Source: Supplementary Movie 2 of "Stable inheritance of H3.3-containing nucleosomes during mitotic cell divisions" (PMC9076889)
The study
The authors tag the histones H3.1 and H3.3 in mouse embryonic stem (ES) cells, label the molecules present at one moment with a dye, and follow them in single living cells over about one cell cycle, in wild-type and mutant lines.

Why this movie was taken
It is the wild-type H3.3 recording. The cells carry a SNAP tag on H3.3, added by genome editing at the endogenous H3f3b gene. They were given the fluorescent SNAP substrate TMR (red) for 30 min, washed, and kept in fresh medium for at least 4 h before filming. Red therefore marks H3.3 made before the wash ("parental"); H3.3 made later is not labelled. Single panel, one channel, spinning-disk microscope. Each frame is a maximum projection of a z-series (3 µm steps, 21 µm depth). The methods give one frame every 20 min for 16 h; this file has 37 frames and no printed clock, so its exact time span is unsure. Scale bar 10 µm.

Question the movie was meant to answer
What happens to the amount and distribution of previously labelled H3.3 in an individual cell over time?

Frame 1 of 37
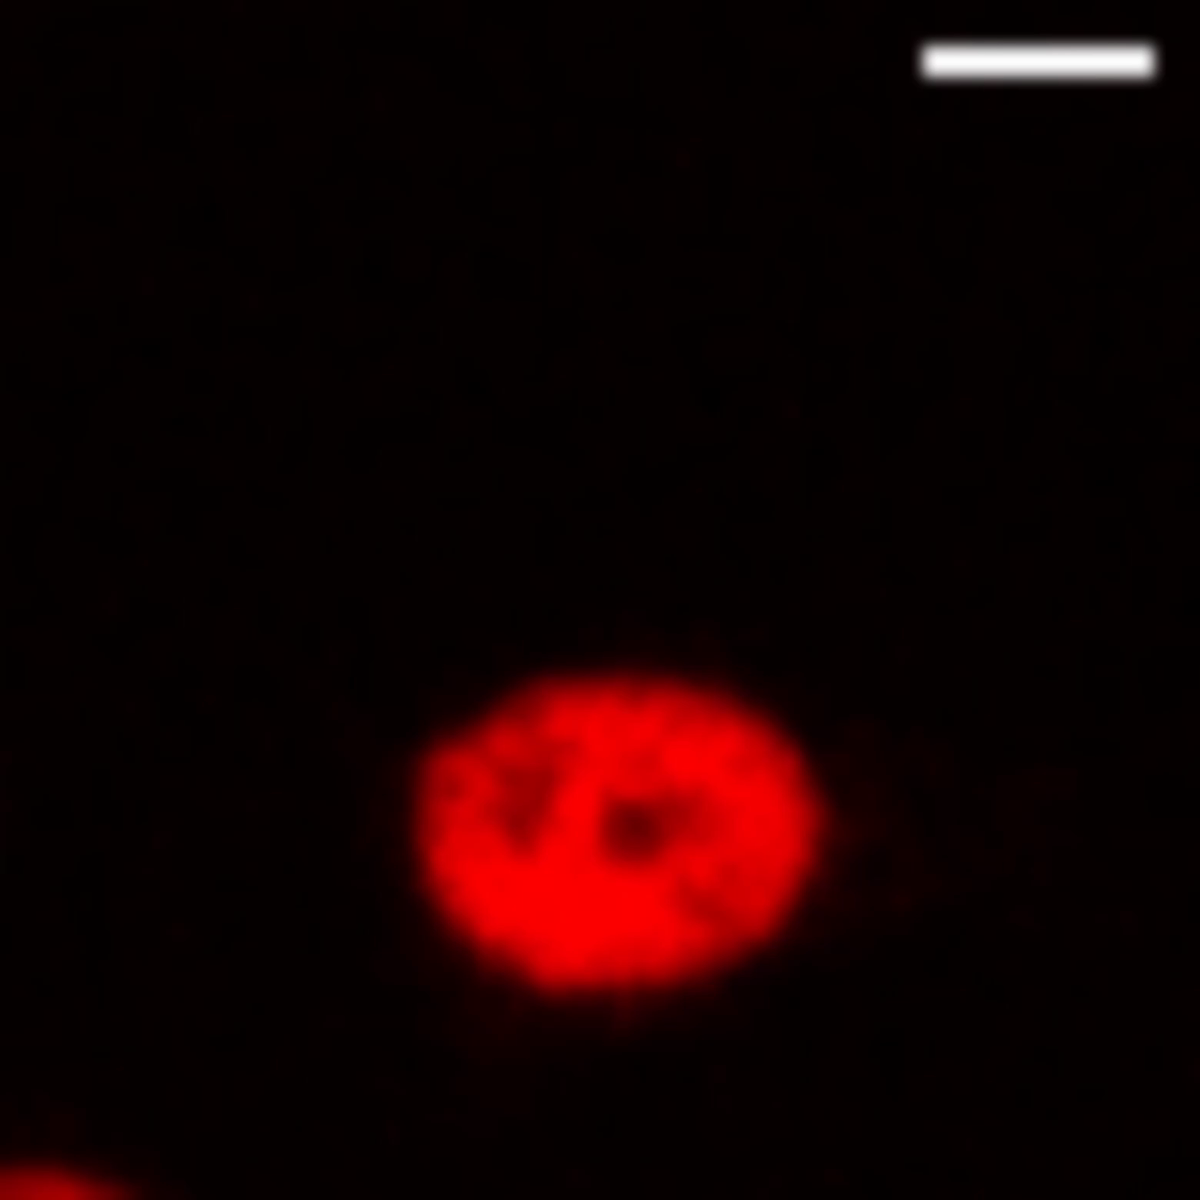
This ES cell carries its parental H3.3 packed into chromatin throughout an intact interphase nucleus. H3.3 is the replication-independent H3 variant: in other work, HIRA places it at active genes and regulatory elements, while DAXX-ATRX places it at telomeres and pericentric repeats, in and out of S phase. Nucleosomes there turn over as transcription and remodelling evict histones, which are either recycled by chaperones or lost and replaced by new H3.3. At replication forks, parental histones are passed to the daughter strands, and mitosis then splits them between two cells.

Because the TMR pulse marked only H3.3 already made, and unlabelled H3.3 is now replacing it, the experiment can ask how much old H3.3 the cell keeps and where. A fall before division would point to eviction and loss, though bleaching must be excluded; division alone should roughly halve the signal per daughter.

Here TMR-H3.3 fills an oval nucleus about 17 by 14 µm, with almost none in the cytoplasm, as expected if the label is mostly chromatin-bound. The dim pockets are probably nucleoli, which hold little chromatin. No condensed chromosomes are visible, so the cell is not in mitosis, but its interphase stage cannot be told. The brightest chromatin looks near display saturation, so small early losses there could be hidden.

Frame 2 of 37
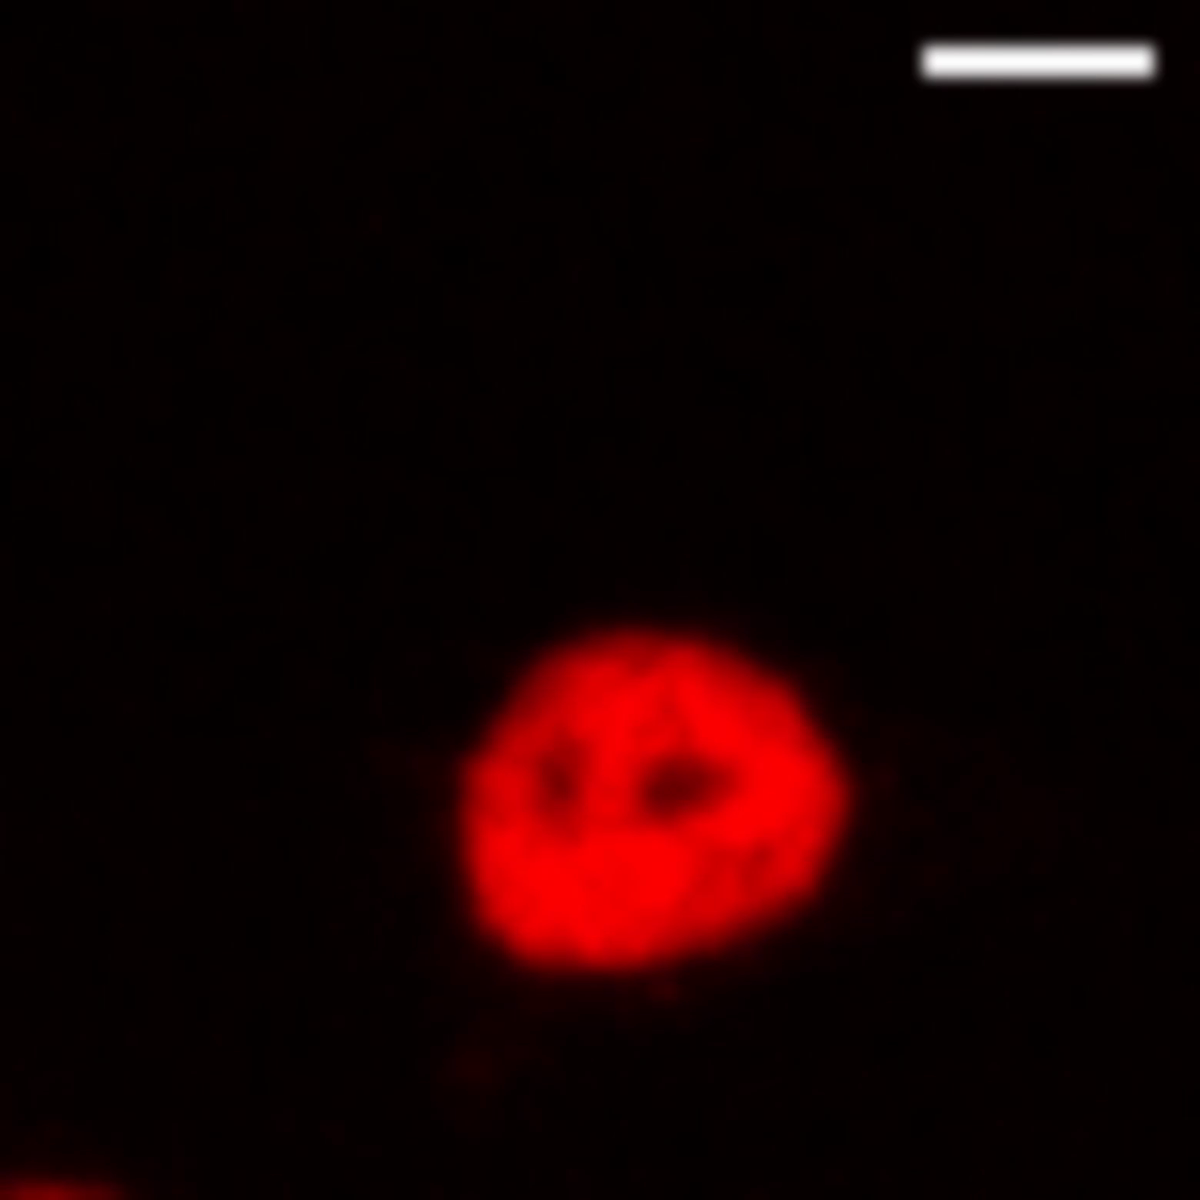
The cell keeps its parental H3.3 in chromatin over this interval, nominally 20 min, while its nucleus moves and changes shape. TMR-H3.3 still fills the nucleus at similar brightness with no visible build-up in the cytoplasm, so no large loss has occurred; slow eviction would be hard to see in one step, especially so near display saturation.

The nucleus has shifted by about 2 µm and become rounder, about 16 by 15 µm. ES cells are motile and have soft, deformable nuclei, so cytoskeletal forces during crawling probably push and reshape it, though rotation or tilt could also change its outline in projection.

The two main H3.3-poor pockets travel with the nucleus and keep roughly the same spacing. This persistence fits nucleoli, whose interiors hold little chromatin, better than random gaps. They look slightly sharper, more likely from a changed viewing angle than from H3.3 leaving them. The chromatin remains uncondensed, so the cell is still in interphase.

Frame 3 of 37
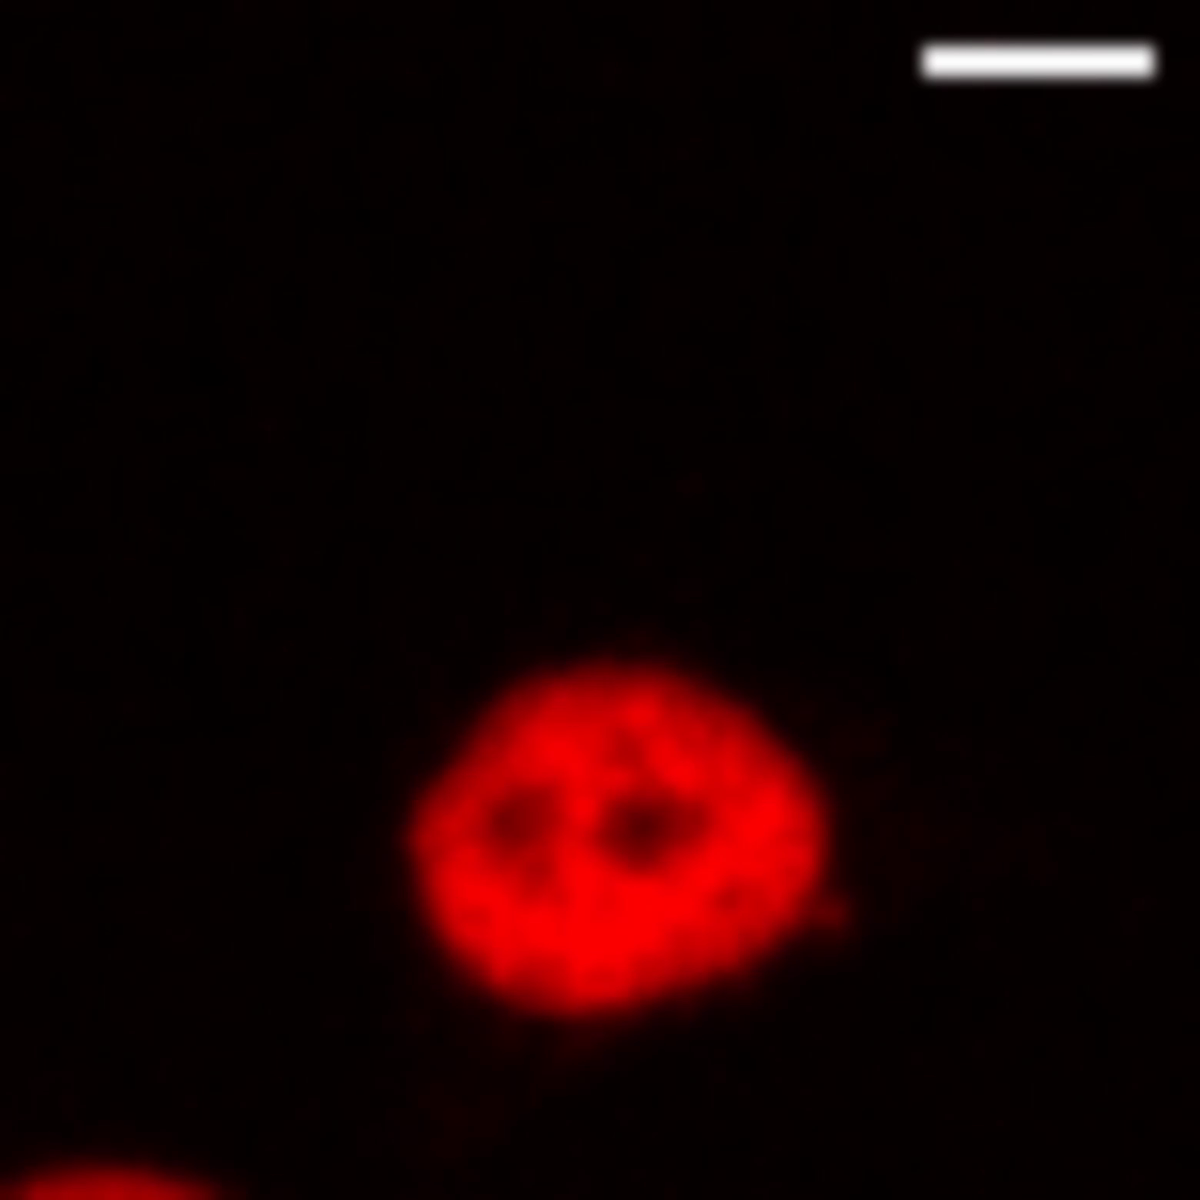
The cell's parental H3.3 becomes slightly less dense as the nucleus spreads, with no sign that the total falls. The nucleus widens to about 18 by 15 µm, about 8% more projected area, while mean TMR-H3.3 brightness drops about 5%. Brightness summed over the nucleus does not decrease, so spreading the same histone through a larger nucleus is the simplest reading. Eviction with unlabelled replacement, or bleaching, is not needed. Less chromatin now sits at display saturation, which partly explains why it looks more mottled.

The nucleus moves about 2 µm while the neighbouring cell's nucleus comes further into view from the opposite direction. Stage drift cannot explain both, so the cells are probably moving or spreading relative to each other.

Both putative nucleoli keep their arrangement, and the chromatin remains in interphase form. A faint speck beside the nuclear edge is probably residual dye in the cytoplasm, though a small nuclear bleb cannot be excluded.

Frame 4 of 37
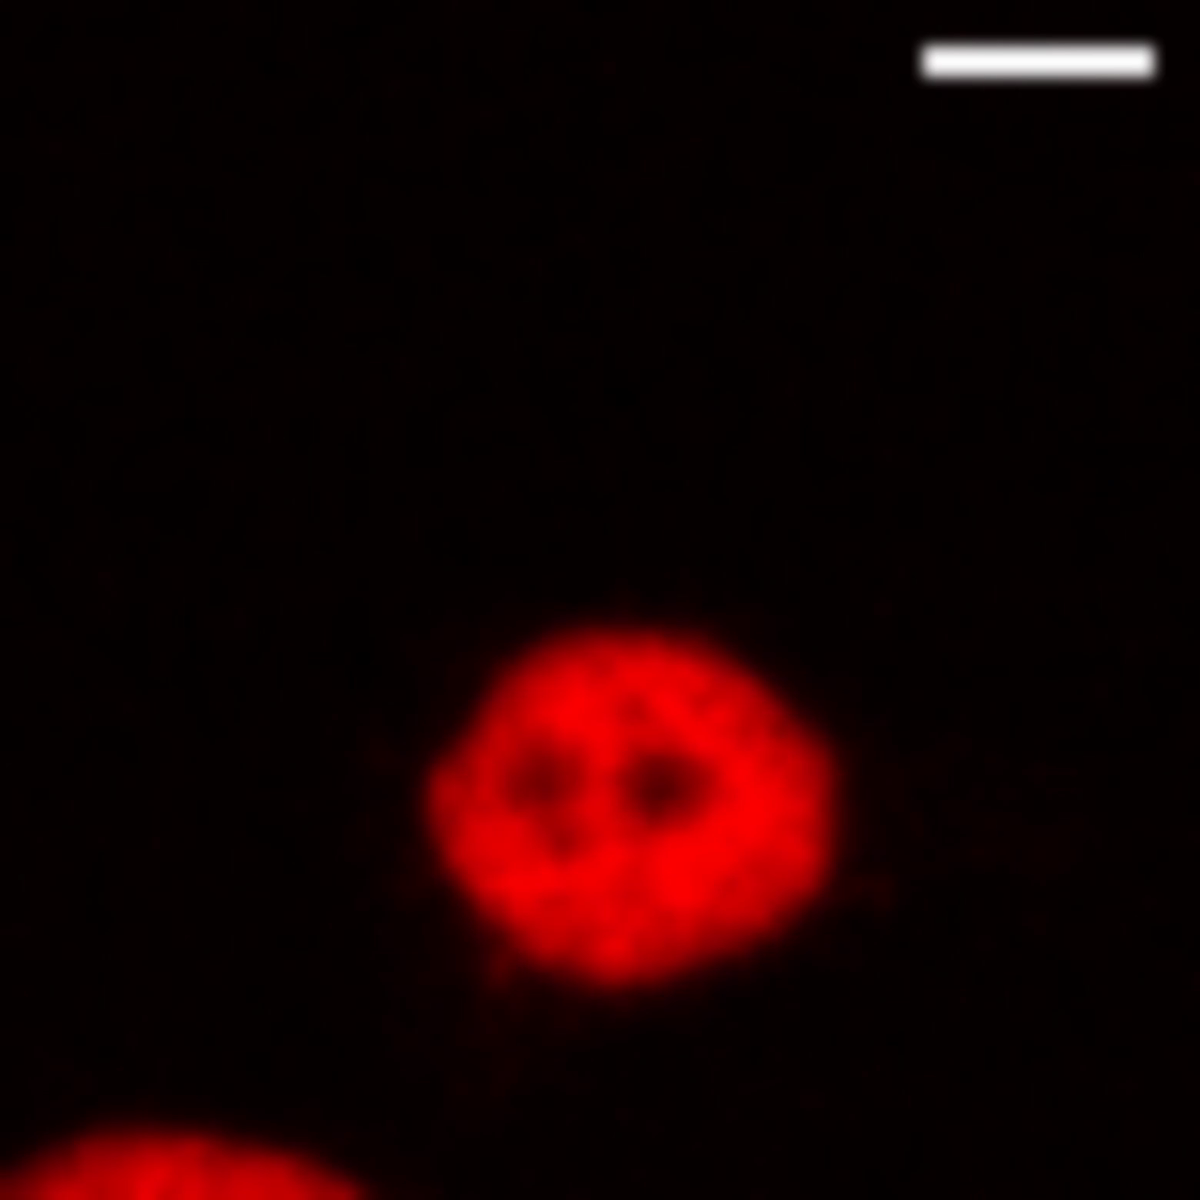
The cell keeps its parental H3.3 in interphase chromatin over this interval. The nucleus, about 17 by 15 µm, covers the same projected area as before, and mean TMR-H3.3 brightness changes by less than 1%. Any eviction with unlabelled replacement is therefore too slow to see in one step. The slightly mottled look is texture becoming visible as less chromatin sits at display saturation.

The two main H3.3-poor pockets, and a smaller one beside the first, keep their arrangement, so the nuclear interior is moving largely as a unit. This again fits nucleoli embedded in a stable chromatin framework.

The nucleus moves about 1.5 µm, and its neighbour now shifts the same general way. Stage drift could account for part of this shared motion, unlike in the previous interval. The faint speck has largely faded from its place beside the nucleus while weak signal appears elsewhere along the edge, which fits mobile residual dye in the cytoplasm better than a stable nuclear bleb.

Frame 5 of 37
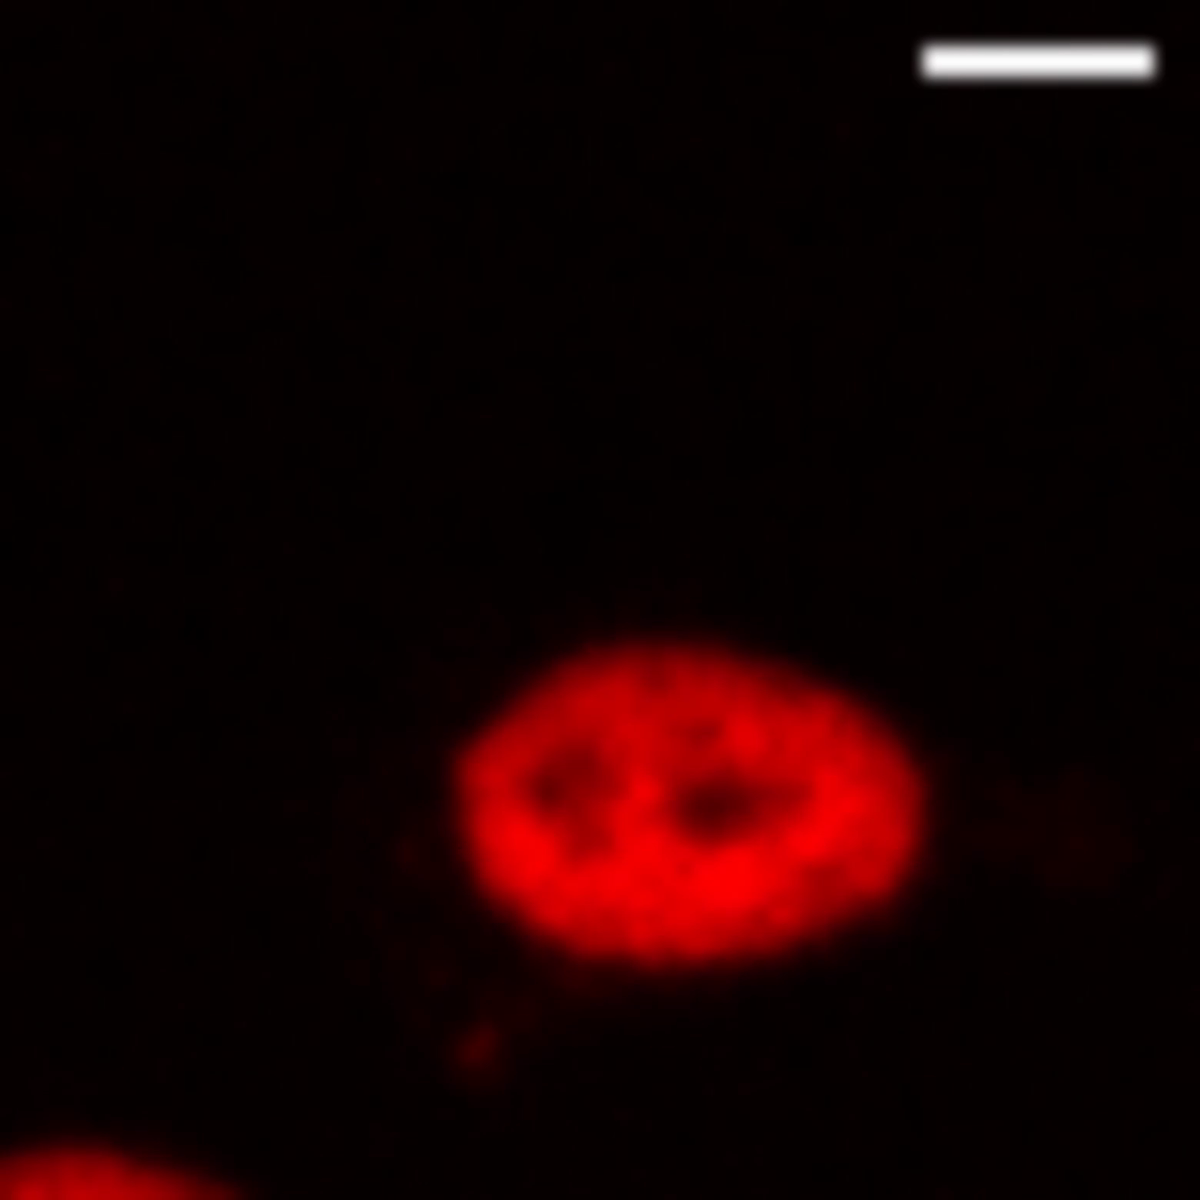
The cell's nucleus is being stretched, and its TMR-H3.3-marked chromatin deforms with it. The nucleus lengthens to about 20 by 13.5 µm, with about 6% more projected area. The two putative nucleoli move apart by about a quarter to a third along the long axis, and one gains a tapered extension. Very faint cytoplasmic signal extends beyond both ends of this axis, so the cell body is probably drawn out the same way. Crawling forces passed through the cytoskeleton to a soft ES-cell nucleus are a likely cause, though tilt could contribute. The nucleus advances about 2.3 µm while its neighbour recedes, so stage drift alone cannot explain it.

Mean TMR-H3.3 brightness falls about 7%, close to the gain in area, so the same parental H3.3 appears spread over a larger outline, not lost. The side away from the neighbour dims most, which favours some tilt.

A faint spot now lies well clear of the nucleus, again suggesting residual cytoplasmic dye.

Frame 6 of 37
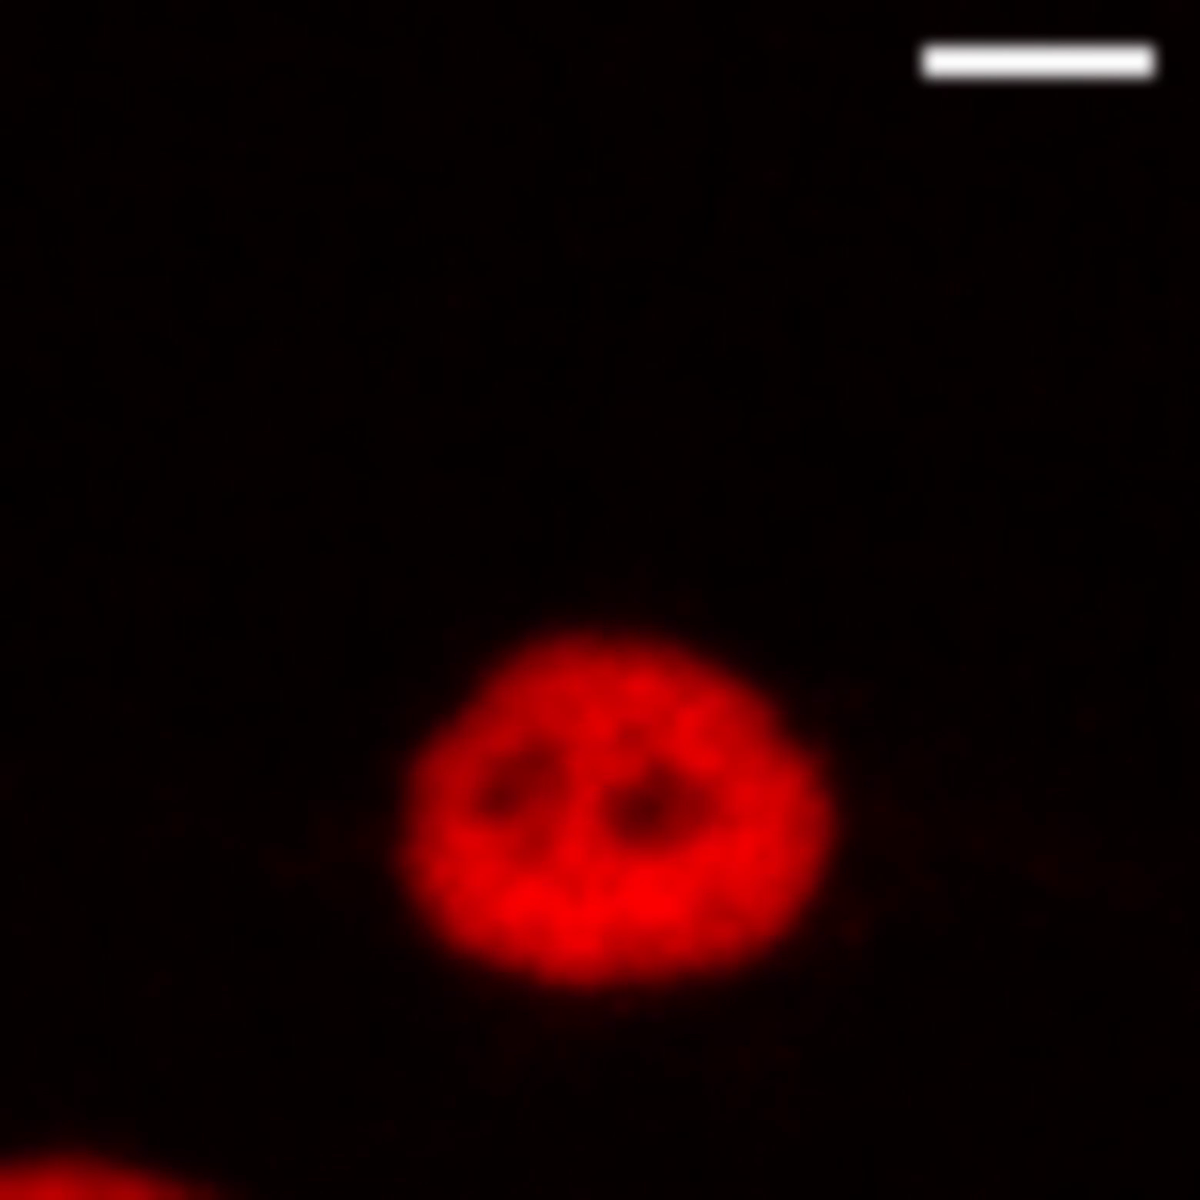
The nucleus largely relaxes from its stretch, so the deformation in the last interval was reversible. It shortens to about 18 by 15 µm with nearly unchanged projected area. The end that had been drawn out pulls in by about 4 µm, while the opposite end advances only about 2 µm. The two putative nucleoli come slightly closer together, and the tapered one becomes more compact. Easing of cytoskeletal pull on a soft, elastic nucleus probably explains this, though rotation could contribute. The nuclear centre moves about 3 µm while the neighbour barely shifts, so stage drift is not the main cause.

The cell keeps its parental H3.3 in uncondensed chromatin. With area steady, mean TMR-H3.3 brightness is steady too, to within about 1%, so a change of nuclear shape by itself costs no visible label. The side nearer the neighbour stays brighter through the shape change, so the unevenness could be a lasting tilt or a real regional difference in labelled chromatin. The detached faint spot is no longer visible, consistent with mobile cytoplasmic dye.

